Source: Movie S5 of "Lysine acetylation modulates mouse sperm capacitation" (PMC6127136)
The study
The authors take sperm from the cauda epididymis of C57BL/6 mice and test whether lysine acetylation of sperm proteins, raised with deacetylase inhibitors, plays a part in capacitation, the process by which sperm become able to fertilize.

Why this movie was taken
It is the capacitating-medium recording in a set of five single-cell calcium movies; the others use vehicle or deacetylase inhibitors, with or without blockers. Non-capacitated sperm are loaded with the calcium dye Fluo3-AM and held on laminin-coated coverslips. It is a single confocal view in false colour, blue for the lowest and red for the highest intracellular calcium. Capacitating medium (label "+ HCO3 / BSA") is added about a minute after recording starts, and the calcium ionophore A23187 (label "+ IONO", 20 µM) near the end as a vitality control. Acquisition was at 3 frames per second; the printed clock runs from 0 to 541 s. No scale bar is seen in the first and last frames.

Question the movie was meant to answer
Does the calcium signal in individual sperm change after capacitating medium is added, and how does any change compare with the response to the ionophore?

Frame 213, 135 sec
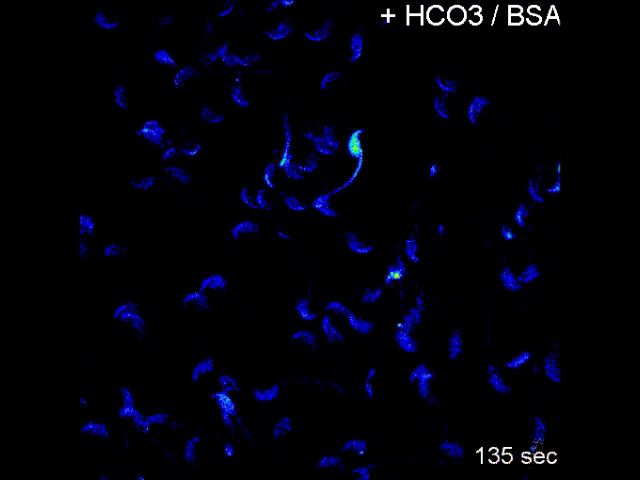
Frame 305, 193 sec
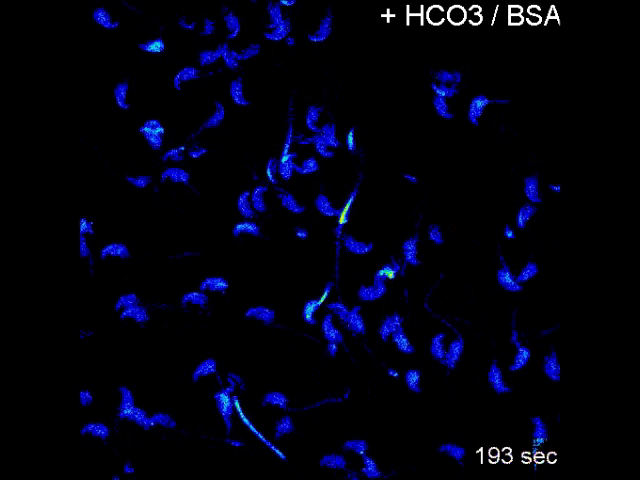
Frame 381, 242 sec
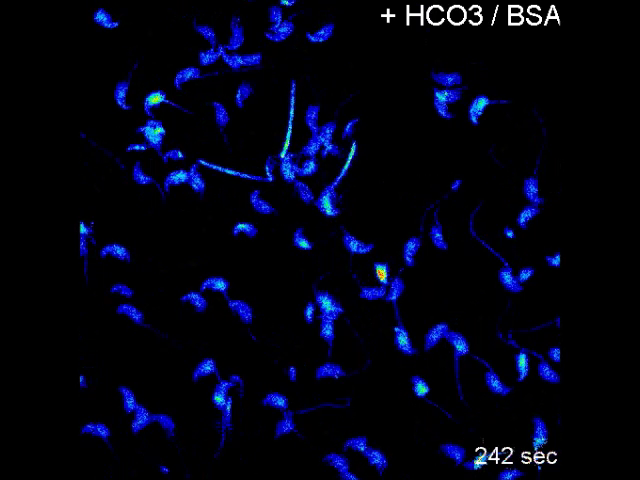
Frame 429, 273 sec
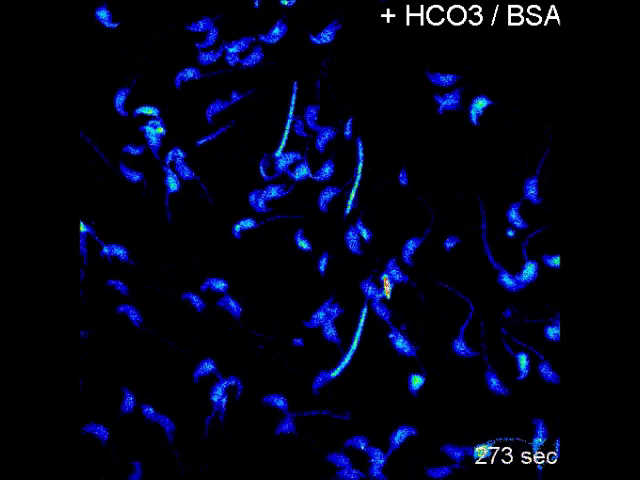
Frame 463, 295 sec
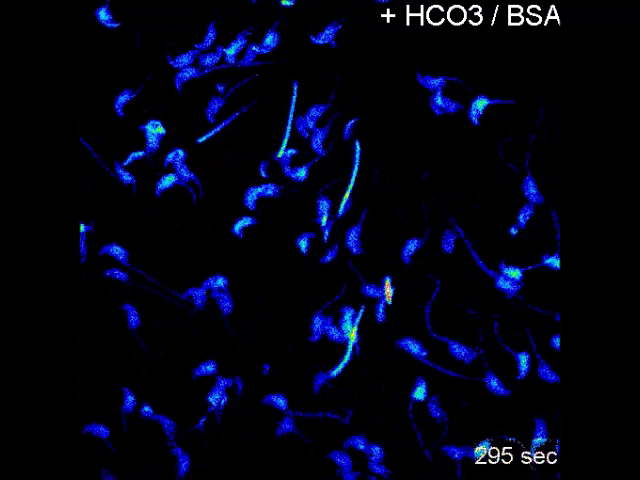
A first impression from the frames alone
One midpiece seems to go bright, dim, then bright again over about two minutes. Frames show: a midpiece-length stretch is bright from about 85 to 122 s. It is reduced by 135 s, then faint but still traceable in nearly the same place and orientation at 139 to 200 s. It is bright along its length again by 232 s and stays so past 300 s. The notes treat these as separate appearances. A thin outline that persists during the dim phase argues against the tail having left the focal plane entirely. Inference: this could be a slow calcium oscillation or a two-episode response, with mitochondria or a store taking up and releasing calcium. Defocus of a fraction of the midpiece's thickness could also do it, and the first and second bright tails could belong to different cells.

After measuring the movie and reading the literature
Blinking sperm tail is probably motion, not calcium
One sperm tail that looks bright, dim and bright again in a calcium movie is most likely swinging in and out of the thin optical slice, because in the dim phase its visible length jumps from frame to frame, and a tail in the no-treatment control does the same.

What could not be done comes first: this movie has no z-stack and no calcium-insensitive dye, so the cause is inferred. Two tests gave weak or contrary results, given below.

The first reader saw a midpiece go bright, dim and bright again and suggested a slow calcium oscillation. The sequence is real, in one tail. In the bright phases it is a steady 75 px rod. Between, in 69 frames over 125-212 s, its median visible length is 37 px and its mid-segment brightness falls from 1.35 to 0.56 on the colour-scale index. The base stays in nearly the same place, so it is very probably one cell.

The dim phase is not a steady faint rod. Length jumps by a median of 12 px per 1.28 s step, against 1 px when bright. The loss is uneven: the base keeps 62% of its signal and the distal part about 4%. At 130.6 s the mid-segment regains its full value for one frame and loses it again, and the first bright phase ends by sudden shortening with no fade. This fits a tail tilting out of a thin slice better than a slow calcium change.

One tail in the vehicle movie S1 does the same: length steps of 13 px while flickering, 0.5 px while still, then it vanishes. The paper's vehicle trace shows no calcium rise. So 2 of 2 traced tails behave this way, both chosen by eye. Movies S2-S4 are untested, since the automatic search missed the known tail.

Against a pure motion account: only 2 of 69 dim frames reach the bright-phase range; the 3 longest dim frames have mid brightness 0.86 against 1.35; and the base dims by 38%, whereas in S1 it hardly changes. Partial defocus could explain this, but a modest real calcium decrease is not excluded. The extra width of the dim tail mostly goes away at matched brightness, and the length-brightness correlation is inflated by the threshold, so neither is counted as independent support.

The parts of the source paper read, with Figs 6 and 7 and the supplement, do not mention the effect. The nearest paper, PMC11560130, describes midpieces of laminin-held mouse sperm "beating in and out of the imaging plane" with a label that is not a calcium dye. PMC6023239 measured vertical excursions of about 14 µm in tethered mouse sperm. What is left is a caution for this one tail: its brightness should not be read as calcium unless its visible length is constant.

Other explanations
1. Slow calcium oscillation or mitochondrial uptake and release as the main cause. For: two bright epochs, the second brighter (mid 1.64 against 1.35); dim-phase brightness rarely returns to the earlier level (2 of 69 frames); the base dims as well. Against: jumps within 1.28 s, uneven base-to-tip loss, no fade before length falls, and a vehicle-control tail with the same flicker. The brighter second epoch coincides with a field-wide rise (mean of lit pixels 0.60 to 0.85). About 5%.
2. Two different sperm. For: a crowded cluster. Against: base persists near one place, full length 75 px both times. About 3%.
3. Whole-field focus change. For: not measured with a focus marker. Against: field area and mean rise smoothly through the dim phase with no matching dip. About 2%.
4. Motion plus a modest real calcium decrease. For: the residual dimming above. Against: partial defocus predicts the same and no measurement separates them. Included in the main explanation, about 0.2 within it.
5. Bleaching. Against: signal recovers and ends brighter. Excluded.

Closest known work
Nearest: PMC11560130 (opened by keyword). Same: mouse sperm held by the head on laminin, midpieces "beating in and out of the imaging plane". Differs: DsRed2 label, used as a motility readout. It also reports Fluo4 midpiece calcium transients after progesterone, before midpiece contraction. Left as new here: only that the effect can look like a calcium episode in this paper's Fluo3 movies.
PMC6023239 (opened by keyword): holography of tethered mouse sperm, z-wave envelope about 14 µm; gives the mechanism, no calcium.
PMC6357160 (opened by keyword): flagellar width as a relative z measure; the principle behind the width test, which was weak here.
PMC4354980 (opened by keyword): transient attachment and reorientation of mouse sperm over seconds; no midpiece calcium signal in the passages read.
PMC2775032 (opened by keyword): BSA-induced calcium rise travels from tail to head and needs CatSper; no oscillating midpiece in the passages read.
PMC13648570: search result only, not opened.

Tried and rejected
- Automatic count of midpiece events in all five movies: rejected, because it failed its positive control. It did not find the target tail; 3, 2, 1, 0, 0 tracks (S5, S1, S2, S3, S4) are not usable as counts.
- Width as proof of defocus: downgraded after brightness matching.
- Length-brightness correlation as independent proof: downgraded, length is threshold-based.
- Calcium oscillation as main cause, two cells, whole-field focus change, bleaching: see rivals.
- Beat periodicity: lag-1 autocorrelation of length 0.18. The 1.28 s sampling cannot resolve a beat, so beating itself is inferred.
- Lateral SD over all dim frames, 3.57, includes tracing noise; repeated in visible frames, 2.72.
- Other S5 tails flicker or appear abruptly in fixed-box projections, but neighbours overlap, so they are not counted.
- The ionophore response of this tail was not measured.

